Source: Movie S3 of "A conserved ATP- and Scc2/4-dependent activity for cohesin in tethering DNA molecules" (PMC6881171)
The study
The authors purify the budding yeast cohesin complex (Smc1, Smc3, Scc1, Scc3) and its loader Scc2-Scc4, and use single-molecule methods (DNA curtains and optical tweezers) to ask what cohesin does to DNA.

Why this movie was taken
It belongs to the DNA curtain experiments. There are no cells. λ-DNA (48.5 kb) is anchored to a lipid bilayer in a flow cell, stretched by flow and, in the double-tethered version, held at both ends; it is imaged by TIRF microscopy. DNA is stained with YOYO-1 (green); cohesin carries quantum dots bound to an HA tag on Scc1 (magenta). The three panels appear to be merge (left), cohesin (middle) and DNA (right). Dotted lines near top and bottom are not explained; they may mark the anchoring positions. The clock (min:s) runs from 0:04 to 24:19, about 5 s per frame. No scale bar. The legend does not give this movie's exact buffer, nucleotide or flow steps; related movies used low salt with ATP.

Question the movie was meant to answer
When and where does cohesin signal appear on the DNA, and does the position or arrangement of the DNA change over time?

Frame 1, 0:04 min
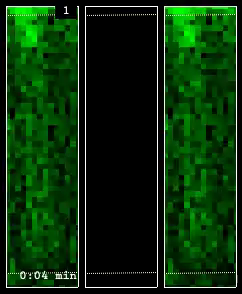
Cohesin is a ring-shaped ATPase: Smc1 and Smc3 form long coiled-coil arms joined at a hinge, Scc1 bridges their ATPase heads, and Scc3 binds Scc1 and DNA. In cells, Scc2-Scc4 stimulates its ATPase and helps it load onto chromosomes, where it holds sister DNAs together and organises chromatin into loops. Here that system is reduced to purified parts and λ-DNA. A 48.5 kb molecule would measure about 16 µm fully stretched, and if both ends are held it can shorten little between its anchors, though any slack could still be gathered in or neighbouring DNAs drawn together. The experiment asks whether cohesin binds this DNA, where it sits, and whether it then rearranges it.

At present the DNA appears to be free of detectable cohesin, since the quantum-dot channel is empty along the whole length between the dotted lines. Unlabelled complexes would not be seen. YOYO-1 reports DNA most strongly beside the upper line, probably where DNA is concentrated near its anchorage. Below it, only weak, broken streaks run lengthwise, perhaps one or two extended molecules undergoing thermal motion, but the signal is too close to background to count strands or to confirm that both ends are tethered. This is the baseline for later binding or rearrangement.

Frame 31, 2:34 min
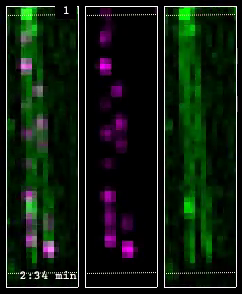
Cohesin is now binding the DNA, and its signal builds up over about 90 seconds. A single faint focus shows by 0:54, several by 1:19, and by 2:34 foci dot two DNA molecules almost end to end. On the left-hand molecule, four sites occupied at 1:19 are still occupied at 2:34, so cohesin there seems held rather than sliding freely; one early focus on the right-hand molecule is lost or moves. Brightening sites may be recruiting more complexes, though the DNA also sharpens, so better focus or lower background could contribute.

YOYO-1 now resolves at least two extended DNAs, close together near the upper anchorage and separate lower down. Neither shortens visibly, as expected if both ends are held. A compact DNA-rich spot forms on the left-hand molecule within about 15 seconds: extra DNA signal sits low on that strand at 1:44-1:49, is higher by 1:54, and by 1:59 reaches its lasting place beside cohesin foci. Loose DNA-rich bodies appear beside the right-hand strand at 1:39-1:44, so the spot may be captured DNA, though cohesin gathering slack would look similar; yeast cohesin can build DNA clusters within about 30 seconds (PMC7875533). The two DNAs have not clearly been drawn together.

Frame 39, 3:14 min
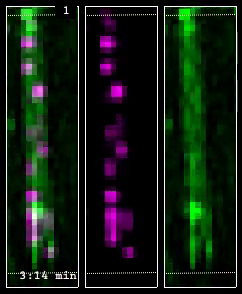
Cohesin keeps accumulating, and the two DNAs may be starting to associate near the compact DNA spot. The beaded foci just below that spot on the left-hand molecule fill into an almost continuous, brighter stretch by 3:09-3:14. Over the same final frames, cohesin on the neighbouring DNA at this level strengthens and spreads until the two signals touch. The YOYO-1 spot also widens toward the right-hand molecule, while both strands stay apart nearer their lower ends, where anchorage would resist convergence.

A cohesin complex, or a cluster, holding both DNAs could produce this pattern, but that is a guess: the gap is only a pixel or two wide, so thermal swinging and optical blur could also join the signals. Several more frames of sustained contact would favour bridging.

Elsewhere, most sites remain occupied within small jitter, again suggesting held complexes. A focus near the upper anchorage brightens abruptly at 3:14, whereas the lowest right-hand focus dims, through loss of complexes or quantum-dot blinking.

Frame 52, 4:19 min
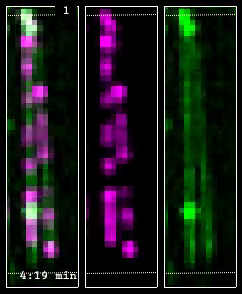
Cohesin continues to load, now by filling gaps between occupied sites, but the two DNAs have not been joined beside the compact spot. There the right-hand cohesin signal condenses into its own focus, and by 3:59 a dark gap separates it from the left-hand stretch; the YOYO-1 strands also remain apart in the lower half. This weakens my earlier bridging suggestion, and thermal swinging or blur now explains that brief contact better. A faint right-hand signal just above it, present from 3:24, still touches the left-hand focus, so a link there remains possible.

Cohesin brightens strongly at the DNA-rich upper anchorage, roughly tripling between 3:19 and 3:59, fills a stretch midway along the right-hand DNA, and by 4:09 covers the gap beside the compact spot. Established foci hardly move, so new arrivals, rather than redistribution, probably add most of the signal. The lowest right-hand focus recovers, consistent with blinking or rebinding. The compact spot stays in place and neither DNA visibly shortens.

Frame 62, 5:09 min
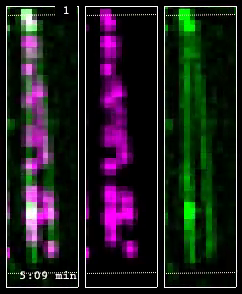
Cohesin now forms a candidate link between the two DNAs beside the compact spot. Its signal on the right-hand DNA first broadens from 4:34 to 4:44; then, by 4:54, a bright patch fills the gap at the spot's lower edge and lasts through 5:09. This revives the bridging idea I had weakened at 4:19.

YOYO-1 still shows two separate strands there, so the DNAs have not visibly been drawn together. Judged against λ-DNA's length, the gap is probably hundreds of nanometres, wider than one roughly 50 nm complex. A cohesin cluster, perhaps on a thin DNA loop too faint to see, could span it; overlapping blur from brightening foci remains possible.

Cohesin also joins the two strands' signals midway along, while the bright right-hand focus above dims and merges with its left-hand neighbour, perhaps by redistribution or blinking. Most other sites remain occupied, the compact spot stays in place, and neither DNA shortens.

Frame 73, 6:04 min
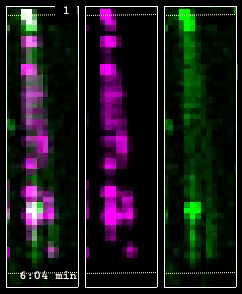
Cohesin has not yet joined the two DNAs, although their upper halves come closer for a short time. From 5:39 to 5:49 the YOYO-1 band there narrows by about a quarter, as the outer flanks of both strands fade and their signals move toward each other; from 5:54 to 6:04 it widens again. Just above the compact spot the strands remain separate throughout. Such a reversible approach fits two mobile strands swinging together without enough cohesin contacts to hold them, or with contacts that let go. Dimming of YOYO-1 near 6:04 also blurs the strands, so a broad, dim band should not be read as pairing.

Along the middle, the right-hand cohesin focus that brightens at 5:29 sits slightly closer to the left-hand DNA by 6:04, and cohesin above it forms a nearly continuous band across both, so contacts may be multiplying.

The cohesin link beside the compact spot persists, supporting a real contact, although YOYO-1 still shows separate strands below it. The spot repeatedly widens toward the right-hand DNA and narrows again, probably thermal motion. Cohesin dims just below the spot and between the two uppermost foci beneath the anchorage, through loss, blinking or bleaching, while the established foci hold position.

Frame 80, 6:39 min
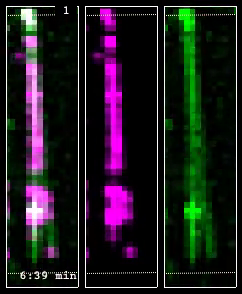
Cohesin has now drawn the two DNAs together along most of their upper length, in a sudden step. At 6:24 YOYO-1 still shows two strands side by side along the middle. By 6:29 the outer edge of the left-hand strand has moved inward, by 6:34 the upper cohesin signals narrow into one line while the midway focus still sits toward the right-hand DNA, and by 6:39 that focus has joined too, so pairing seems to spread downward. Left-hand foci shift right and right-hand ones shift left, which argues against both DNAs simply swaying with flow.

YOYO-1 also becomes a narrower, brighter line: over the upper half its width falls by roughly a third between 6:24 and 6:39, below the width of the brief approach near 5:39. Once a few cohesin contacts hold the DNAs close, neighbouring complexes can probably capture the second strand too, zipping them together. Overlap and reduced thermal motion could explain much of the cohesin brightening, without new loading.

Below the compact spot the strands still diverge toward separate lower anchorages, and neither visibly shortens.

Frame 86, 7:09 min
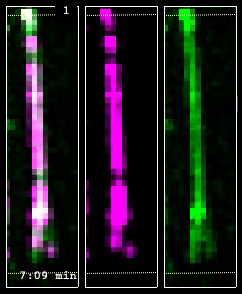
Cohesin has extended the pairing down to the compact DNA spot, leaving a Y-shaped fork just below it. At 6:39 YOYO-1 was still broad above the spot; by 6:44 it is closing and by 6:49 it has narrowed and brightened most of the way there, so this stretch zips within about ten seconds. The cohesin patch then loses its outer parts on both sides over the next twenty seconds, and the spot moves slightly toward the right-hand DNA. This inward movement of both strands fits mutual pulling and strengthens the zipping interpretation. The short cohesin-poor stretch just above the patch also looks paired, so contacts on either side may suffice to hold it.

Below the fork, cohesin signal strengthens on the left-hand strand by 6:54 and persists, through new binding or steadier DNA. The lowest right-hand focus stays near its anchorage. After 6:59 the fork hardly advances, probably because closing it further would bend and stretch DNA against fixed ends. Neither molecule visibly shortens, so the rearrangement is mainly sideways.

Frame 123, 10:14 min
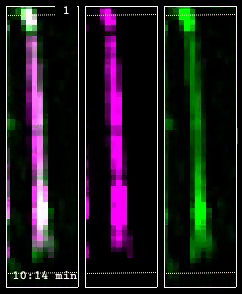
Cohesin holds the two DNAs together for the whole three minutes, so the pairing looks stable. The sudden zipping has given way to a slow tightening at the fork. The compact DNA spot becomes narrower and longer by 7:39 and stays that way, with its YOYO-1 signal reaching further toward the lower anchorages. The lowest right-hand cohesin focus shifts slightly inward and dims, and the two DNA legs lie closer together. The fork has therefore probably advanced a little after 7:09, with the remaining legs bent more steeply toward their fixed ends.

Cohesin on the lower left-hand leg drops abruptly at 9:19, is weakest at 9:44 and partly recovers by 10:14; the sharp step fits a few labels going dark or leaving, and the recovery fits blinking or rebinding. The focus beneath the upper anchorage weakens steadily, then signal fills the gap below it from about 9:54; rebinding or movement along the DNA could explain this. YOYO-1 brightness over the upper half rises and falls several times, with a dip in the last ten seconds, but the paired line itself remains single. Neither DNA visibly shortens.

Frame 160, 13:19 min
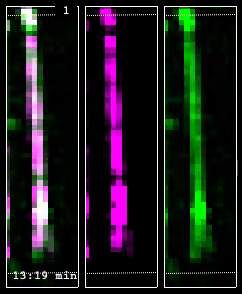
Cohesin keeps the two DNAs paired for three more minutes, and neither the fork nor the compact DNA spot clearly moves. The structure has probably reached a balance between cohesin contacts and tension from the fixed ends.

Cohesin's distribution changes slowly on the upper half. Its right-hand fringe there thins by roughly a quarter to a third, mostly by 12:30, and from 11:44 a weaker stretch appears below the uppermost focus under the anchorage; it persists at 13:19 while that focus brightens. Some complexes may have left or shifted along the DNA, but quantum-dot blinking or bleaching could also thin the signal. The YOYO-1 line stays single through this stretch, so the pair does not visibly reopen, and the remaining contacts seem enough to hold it.

YOYO-1 along the upper half dims and recovers repeatedly, for example near 11:44 and 12:24, without matching changes in cohesin. These swings probably reflect the dye or its imaging rather than DNA leaving the pair.

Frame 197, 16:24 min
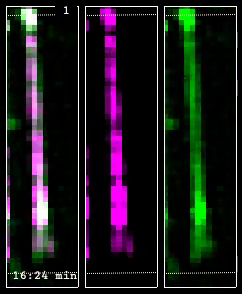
Cohesin still holds the two DNAs as a pair, although its signal along them is thinning. The YOYO-1 line stays single above the fork, and neither the fork nor the compact DNA spot clearly moves. The pairing therefore does not seem to need a continuous coat of cohesin: enough contacts probably remain, including complexes without a visible quantum dot.

The thinning is patchy. Along the upper half, cohesin becomes dimmer and more broken between persistent foci, and from 15:24 a weaker stretch also appears at the top of the bright segment above the spot. On the lower left-hand leg, cohesin dims at 14:54, recovers at 15:24, then is weak again at 15:54 and 16:24. That recovery favours blinking or rebinding there, while bleaching or slow dissociation could explain the wider decline. The patch at the spot remains bright, but its signal is saturated, so modest loss there would be hidden.

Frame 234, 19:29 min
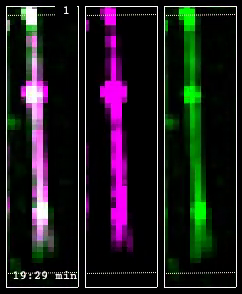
A large cohesin cluster has landed on the paired DNAs, and DNA signal then builds up at the same place. The cluster appears in one step at 19:09, on the left flank of the upper half, and by 19:14 it spans the pair. YOYO-1 there is barely raised at first, but by 19:29 the compact spot is bright in both signals; cohesin's spread stops growing after 19:14, so leakage between channels is an unlikely cause of this later rise. The cluster may have gathered slack from the tethered strands, bound loose DNA, or carried DNA that came into view only later. Yeast cohesin clusters can collect DNA within about 30 seconds (PMC7875533), but here nearby foci do not move toward the spot and the pair stays taut, so the source of the DNA is unknown. The cluster stays in place for the 20 seconds after it arrives.

Another DNA-rich body touches the pair midway at 18:29-18:34 but is gone by 18:39, without bright cohesin of its own, so that contact was brief.

Cohesin returns below the old spot from 17:54, so the earlier thinning was not simply irreversible bleaching. The pairing and fork persist.

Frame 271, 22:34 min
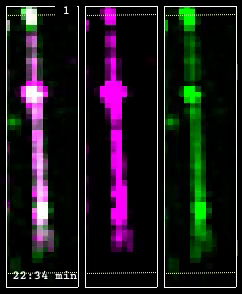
The cohesin-DNA clump has stayed where it formed for three minutes, so its attachment is stable, unlike the brief contact at 18:29. It stays bright in both cohesin and YOYO-1 and neither slides along the pair nor grows clearly. Many cohesin complexes probably hold it at once, so losing a single contact would not release it. At 21:29 extra cohesin flares beside the clump but is gone five seconds later, probably a cluster that failed to attach. The pair, the older DNA spot and the fork also hold their positions, which suggests that tension and cohesin contacts remain balanced.

From 22:29 YOYO-1 drops along the upper half, with an almost dark gap just above the clump at 22:34, although the line was intact at 22:04. The DNA has probably not broken: cohesin still runs through the gap, its foci have not moved, and a severed, stretched molecule should recoil. Unsaturated cohesin signal on the same upper stretch does not dim, so a change affecting mainly the YOYO-1 signal fits better than the whole assembly moving away from the surface. Cohesin stays patchy between its persistent foci, without clear new loading.

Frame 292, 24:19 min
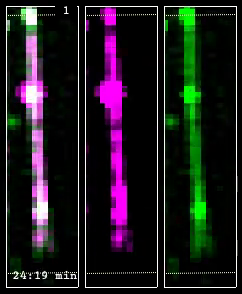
Cohesin still holds the two DNAs as a pair at the end of the movie, about 17 minutes after zipping slowed at the fork. The clump on the upper half and the older DNA spot stay where they were, so the whole assembly is stable on this timescale.

The DNA just above the clump was not broken: YOYO-1 partly recovers there by 22:54, fades again between 23:04 and 23:34, and is back from 23:39. The foci keep their places through each dip, so this is a reversible change in signal. From 24:04 to 24:19 cohesin nearly doubles in the stretch beneath the uppermost focus, while YOYO-1 there rises only slightly and cohesin elsewhere hardly changes. A local return of cohesin, by rebinding, movement along the DNA or quantum dots switching back on, explains this best.

At 23:09 the right-hand leg below the fork brightens in both signals; YOYO-1 stays raised at 23:14 and is normal by 23:19, without loss from the other leg. A passing body carrying DNA and cohesin probably touched it; the fork does not reopen. DNA-rich bodies also appear nearby at 23:04 and from 23:39, but neither stays. Neither tethered DNA visibly shortens, so the clearest lasting rearrangements are sideways pairing and growth of the clump, rather than lengthwise compaction.

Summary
Cohesin is a ring-shaped ATPase that binds DNA and, in cells, holds DNA segments together. Here it starts undetectable on the DNA (0:04). Foci first appear by 0:54 and, by 2:34, dot two stretched λ-DNAs. Most stay in place while new signal fills the gaps, so cohesin appears held rather than freely sliding; human cohesin also diffuses little on doubly tethered DNA in low salt (PMC5167347). A compact DNA spot forms on one strand by 1:59. Candidate links between the DNAs come and go from 3:14, one beside the spot lasts from 4:54, and the upper halves approach and part again around 5:39-5:54.

Between 6:29 and 6:39 the DNAs come together along most of their upper length. By about 6:49 pairing nears the compact spot, and by 7:09 it leaves a fork just below, where tension toward separate lower anchorages probably opposes further closure. Several cohesin contacts probably brought the strands close enough for neighbouring complexes to bind both. The pair then tightens slightly and persists to 24:19, although cohesin signal thins in places. A large cohesin cluster lands at 19:09, gains DNA signal over the next 20 seconds and stays. Neither tethered DNA visibly shortens.

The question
The movie answers this partly. Timing and location are clear: cohesin is undetected at 0:04, present by 0:54, and along much of both DNAs by 4:19, with persistent foci and strong signal at the upper anchorage and compact spot. Rearrangement is also clear: separate strands at 4:19 become one line above a fork at 7:09, still paired at 16:24 and 24:19. The 6:29-6:49 frames show the main step.

Cohesin as the cause is well supported by timing. In two companion movies other DNA pairs also join after cohesin binds, but on their own schedules and over minutes, which argues against one change in flow. None of these three movies is a cohesin-free control. This movie cannot show whether ATP or Scc2-Scc4 is needed, whether single complexes or clusters bridge, or whether rings encircle DNA; purified fission yeast cohesin topologically captured a second DNA efficiently only when it was single-stranded (PMC5786502). Fixed ends limit any test of lengthwise compaction.

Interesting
1. Pairing is abrupt after minutes of cohesin binding and one failed approach, then stalls at a fork. This could mean cooperative bridging limited by tension. The companion pairs, which start further apart, close more gradually and also keep forks, so strand spacing may set the speed. I am confident of the sequence, moderately of the mechanism. Varying cohesin dose, strand spacing and tension would test it; unlabelled cohesin would check whether multivalent quantum dots help link strands.

2. Pairing survives patchy thinning of cohesin signal. A few contacts, or complexes without visible dots, may suffice. I am confident that pairing persists, but not that cohesin leaves, because dots blink and signal returns in places. Washing out free cohesin, using stable dyes, then adding salt or cleaving an engineered Scc1 would test what holds the pair.

3. The cohesin cluster at 19:09 shows cohesin before most of its DNA signal, so it may collect DNA after landing. Arrival and order are clear; whether the DNA comes from the tethers, from solution or from inside the cluster is not. The older spot may instead be captured DNA, as loose DNA bodies pass just before it forms. Adding differently labelled DNA, with and without cohesin or ATP, would test this.

